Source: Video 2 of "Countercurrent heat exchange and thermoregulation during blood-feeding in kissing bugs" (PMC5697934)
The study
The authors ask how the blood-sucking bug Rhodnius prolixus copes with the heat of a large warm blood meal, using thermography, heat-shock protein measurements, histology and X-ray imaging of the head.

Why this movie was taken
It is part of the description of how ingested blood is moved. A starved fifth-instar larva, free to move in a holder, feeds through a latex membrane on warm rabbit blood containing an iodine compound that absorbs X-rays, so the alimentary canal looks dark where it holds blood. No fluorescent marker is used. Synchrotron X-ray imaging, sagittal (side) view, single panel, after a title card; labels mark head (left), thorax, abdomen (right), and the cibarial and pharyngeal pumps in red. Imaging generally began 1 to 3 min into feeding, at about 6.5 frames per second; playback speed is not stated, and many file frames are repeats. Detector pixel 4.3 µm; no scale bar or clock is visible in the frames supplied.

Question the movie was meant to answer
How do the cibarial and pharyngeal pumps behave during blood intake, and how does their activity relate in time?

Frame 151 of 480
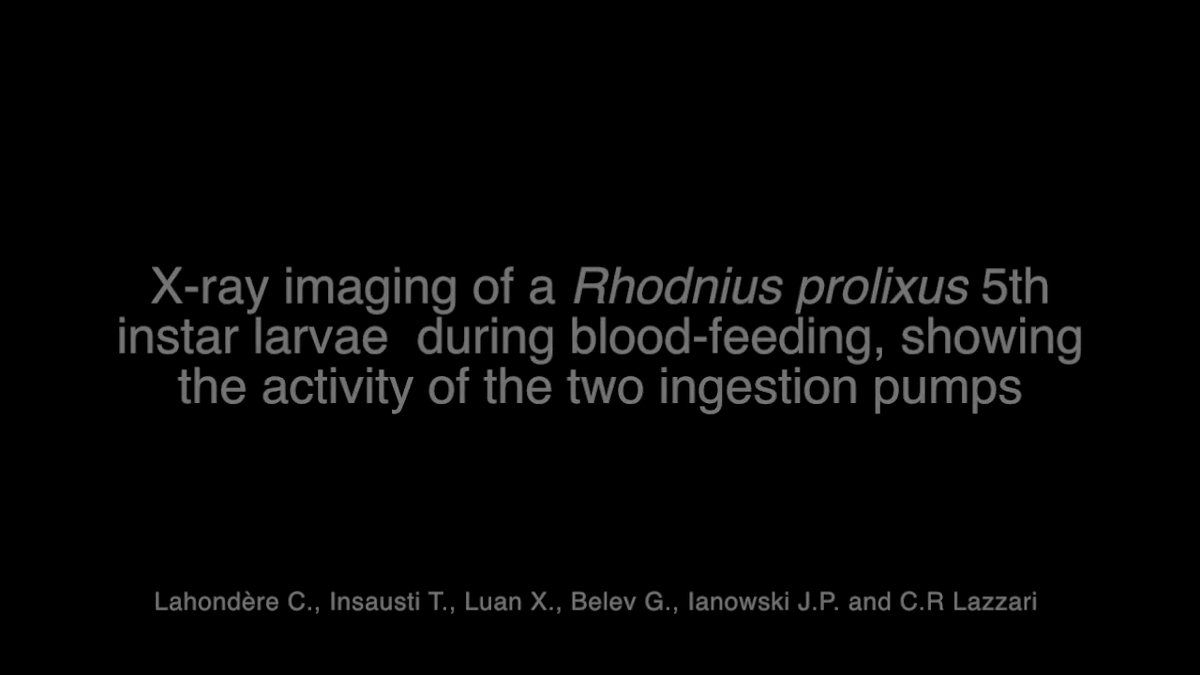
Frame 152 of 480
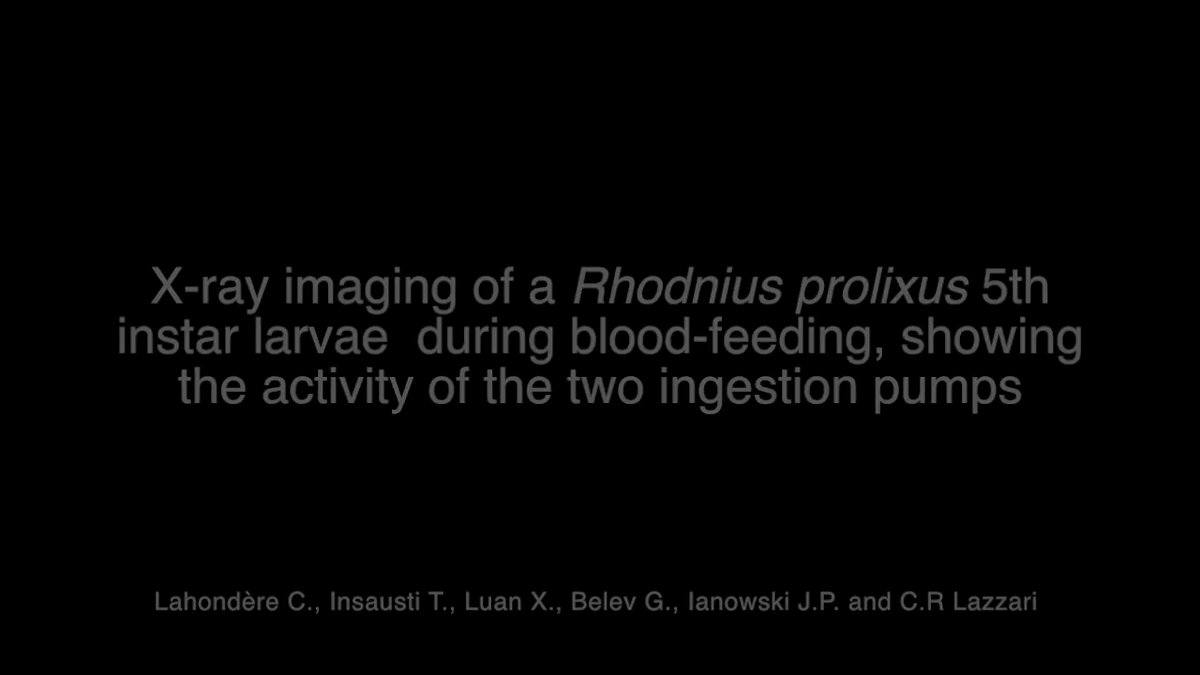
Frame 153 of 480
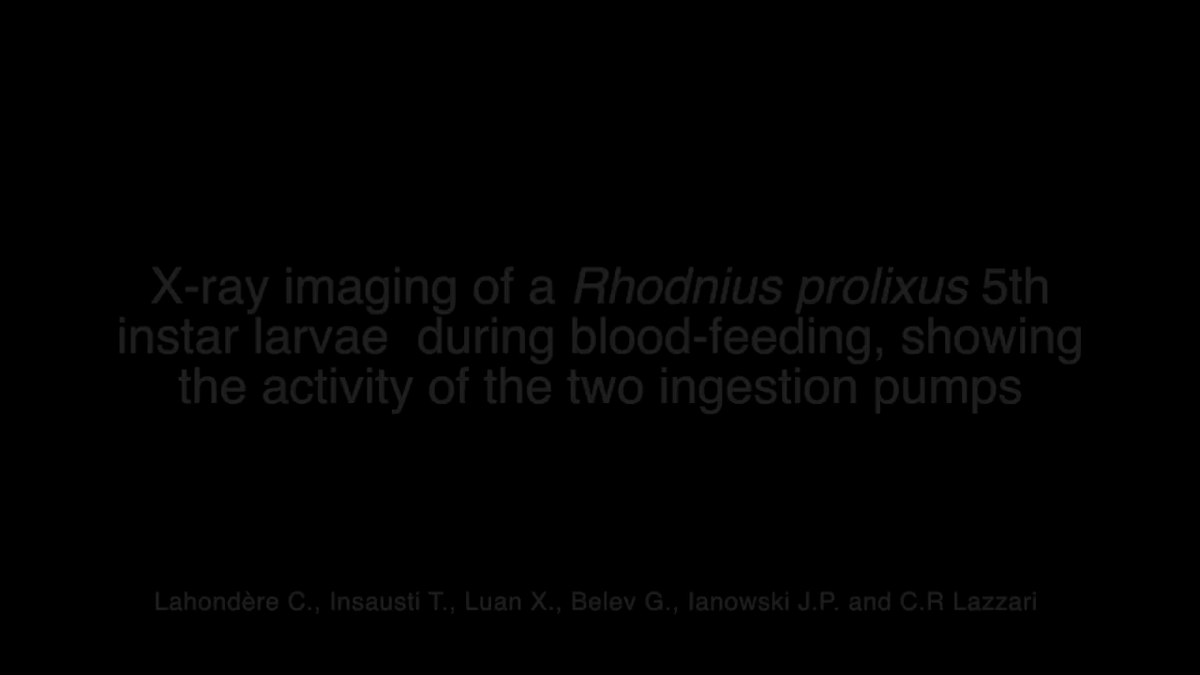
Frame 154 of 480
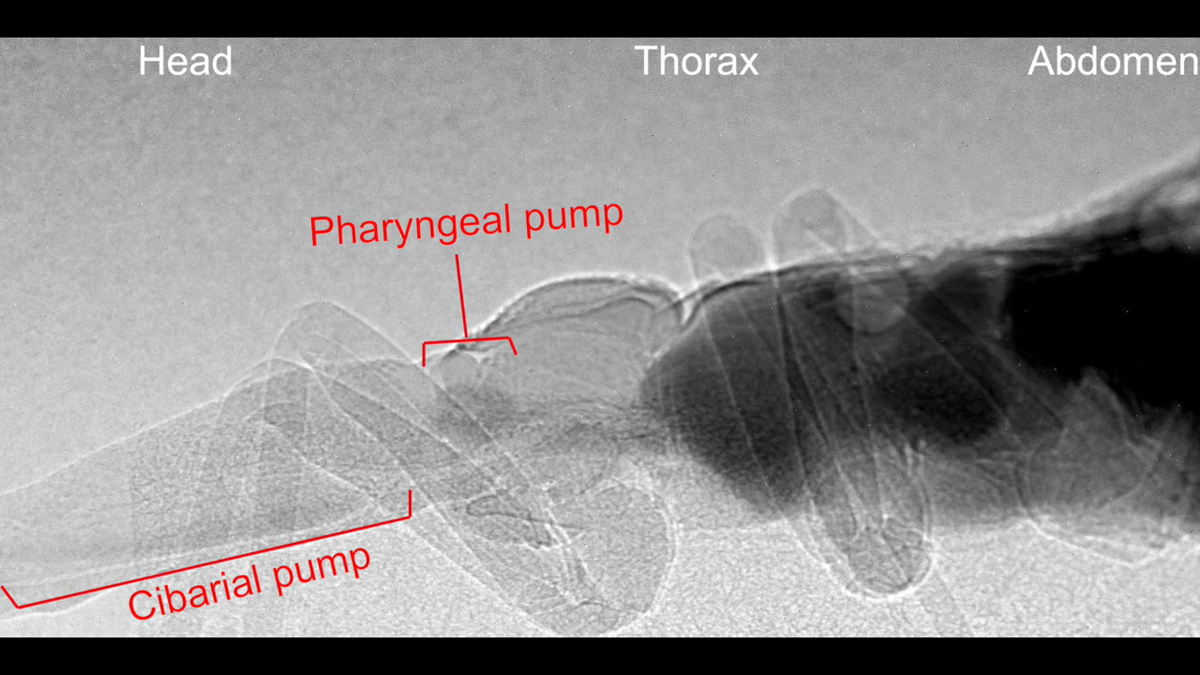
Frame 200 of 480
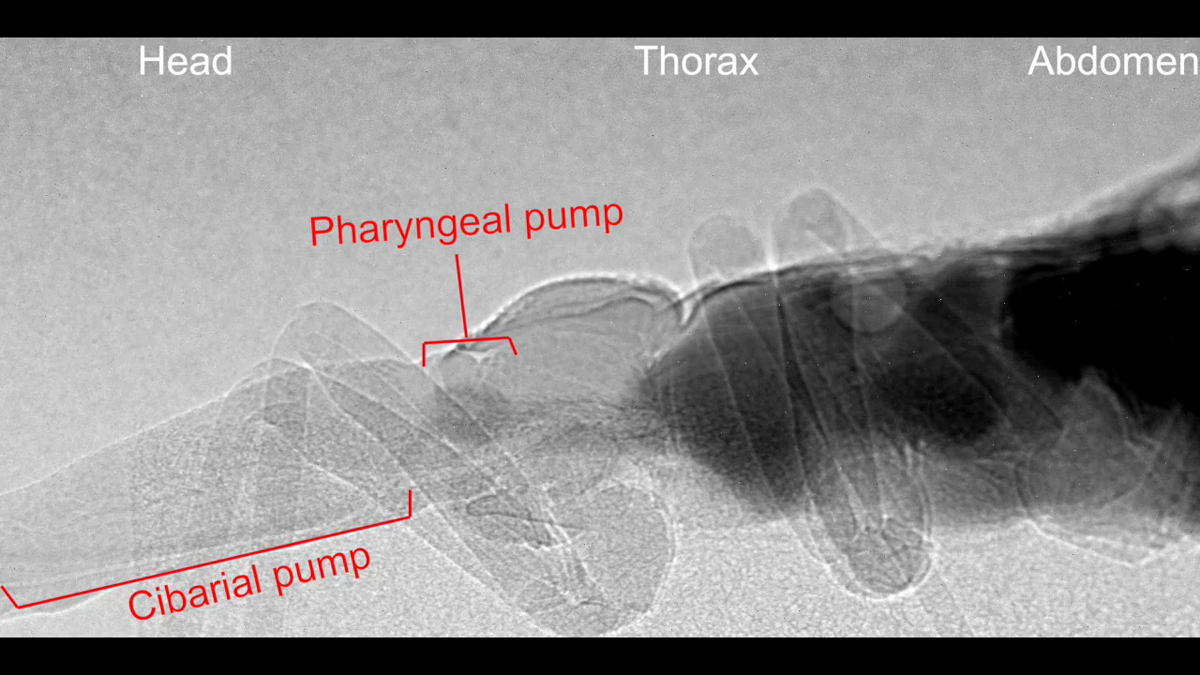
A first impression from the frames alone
The fast filling and slow emptying could be a time-reversed alias of a faster pump. Seen: full cibarial loads come four images apart, each filling takes one image and the complete emptying takes three. Established: at 6.5 images per second, a true rate of about 4.9 strokes per second (6.5 minus 1.6) would give the same apparent period but with the order of phases reversed. Inference: the real stroke could then be slow filling and rapid recoil, the opposite of what it looks like here. The apparent order of any small lag between pumps would also be reversed. The mainly opposite phase of cibarium and pharynx survives aliasing, so that conclusion is firmer than the rate or the stroke shape. The earlier summary warned of undersampling but not of this reversal.

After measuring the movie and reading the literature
Slow X-ray filming leaves bug's pump rhythm ambiguous
In two slow X-ray films of feeding kissing bugs the head pump seems to beat about two times a second and to fill faster than it empties, but a pump beating more than twice as fast with the opposite stroke shape could look the same, and nothing available settles which is true.

A kissing bug draws blood with a large cibarial pump that passes it to a small pharyngeal pump. The first reader saw the cibarium fill in one image and empty over three, and asked whether slow filming could be showing a faster stroke backwards. The deciding tests (fast filming, muscle recordings, exposure time) are not available, so reversal stays untested.

Video 2 contains less than it appears to: nine X-ray images looped eight times. Both fillings take one image, but the four-image spacing is a single interval, and only one of two complete emptyings takes three images. The image just before the reader's window is already about 70% full and the next about 25%. No regular four-image stroke is established.

Video 3 is a better test: 244 non-repeating images, one recording. The cibarium pulses clearly (sd 13.0 against 4.8 in the flank control). Peaks are mostly three or four images apart. Filling takes one image in 27 of 65 cases and two in 38; emptying takes at least two in 57 of 66. The rhythm drifts from 0.34 to 0.24 cycles per image. At 6.5 images per second that is 2.2 slowing to 1.55 Hz or, reversed, 4.3 speeding up to 4.95 Hz. Sampling cannot choose.

Outside evidence conflicts. Stroke volumes estimated from absorption would deliver about 14-83 microlitres in 15 minutes at 1.6 Hz and 43-254 at 4.9 Hz, and reported meals favour the higher figure (inference). But there is no scale bar, and part of the pump is out of frame, so volume is underestimated. Against the faster rate, speed was limited by X-ray flux, which suggests a long exposure; that would cut a 4.9 Hz rhythm to about 0.29 of its size, yet Video 2 shows distinct full and empty states. The peaking order would run front to back if reversed, but blur may create this. I put the reversed reading at about 35%.

Antiphase is firmer, though not perfect: in Video 3 the pharynx is 153.5 +/- 7.7 degrees from the cibarium, a size that folding leaves unchanged while its sign is lost; in Video 2 the pharynx box is darkest at two of three cibarial low points. Figure 6D, the paper's plot, alternates at almost every sample, where any lag is forced to zero or half a cycle.

The caution is therefore sound and extends to Figure 6D. What is new is only that limit on these data; aliasing is textbook, and mosquito pumps have been X-rayed at 30 images per second.

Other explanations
(a) True rate below 3.25 Hz with quicker filling than emptying, about 60%. For: simplest reading; distinct full and empty states despite a probably long exposure; a falling rate needs no special cause. Against: low delivered volume at the scales I think likely. Within this, irregular stroke timing is favoured for Video 2 (a high at image 0 or earlier, then 2, then 6). (b) Folded rate of 3.25-6.5 Hz, slow filling and rapid emptying, about 35%. For: volume budget; possible front-to-back order. Against: expected blur; needs the rate to rise from 4.3 to 4.95 Hz in Video 3. (c) Rate above 6.5 Hz, about 5%: allowed by sampling, disfavoured by blur. (d) Loop, beam flicker or body motion makes the pulsing: rejected. Video 3 does not loop; pump halves agree (r = 0.80); flank control sd is 4.8 against 13.0, with autocorrelation no larger than 0.14 in size at lags 1-6; head shift in Video 2 is at most 0.3 pixel.

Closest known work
Nearest: PMC5697934 (source, opened): same movies, antiphase at 6.5 fps, no discussion of folding in the passages read. PMC4604556 (opened by keyword): mosquito two-pump X-ray imaging, 2.0 and 3.9 Hz with a phase shift between pumps; same measurement, other insects. PMC5861067 (opened by keyword): mosquito two-pump X-ray at 30 fps; faster sampling, other insects. PMC5700186 (opened by keyword): Rhodnius intake 17.26 mg/min on rats; stage not checked. PMC6264878 (opened by keyword): only cites Smith 1979 (Rhodnius pump) and Guarneri 2000 (electrical monitoring of triatomine cibarial pump), likely to hold the decisive rates but not read. PMC5697928 (opened by keyword): commentary, no match for 'pump'. Left as new: only that this data set, including Fig. 6D and Videos 2-3, cannot fix rate or stroke direction. Aliasing itself is textbook.

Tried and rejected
Along-pump phase as a direction test: main chamber (x 165-318) within about 7 degrees of zero, so no travelling wave there; only posterior end (+48), neck (+120) and pharynx (+153.5 +/- 7.7, coherence 0.55) differ, and mixing may explain end and neck; posterior-end phase also changed between halves (26 and 75 degrees). Control delay of one image gave -99 degrees as expected. Blur test on partly filled Video 2 images: not linear mixes of full and empty (residual 14-28 against 5-10 mid-pump), but a roof sweeping during a long exposure would do the same. Absolute darkness against crop: inconclusive; Video 3 pump modulation is small (5-95% range at most 75 against full-minus-empty up to 167 in Video 2), which could be blur, shallower strokes, view or a different blood mix. First pharynx box in Video 3 gave no clear relation (largest correlation 0.18); a coherence map then placed it, so that box was chosen after seeing the data. Literature searches gave no direct pump-rate or aliasing match.

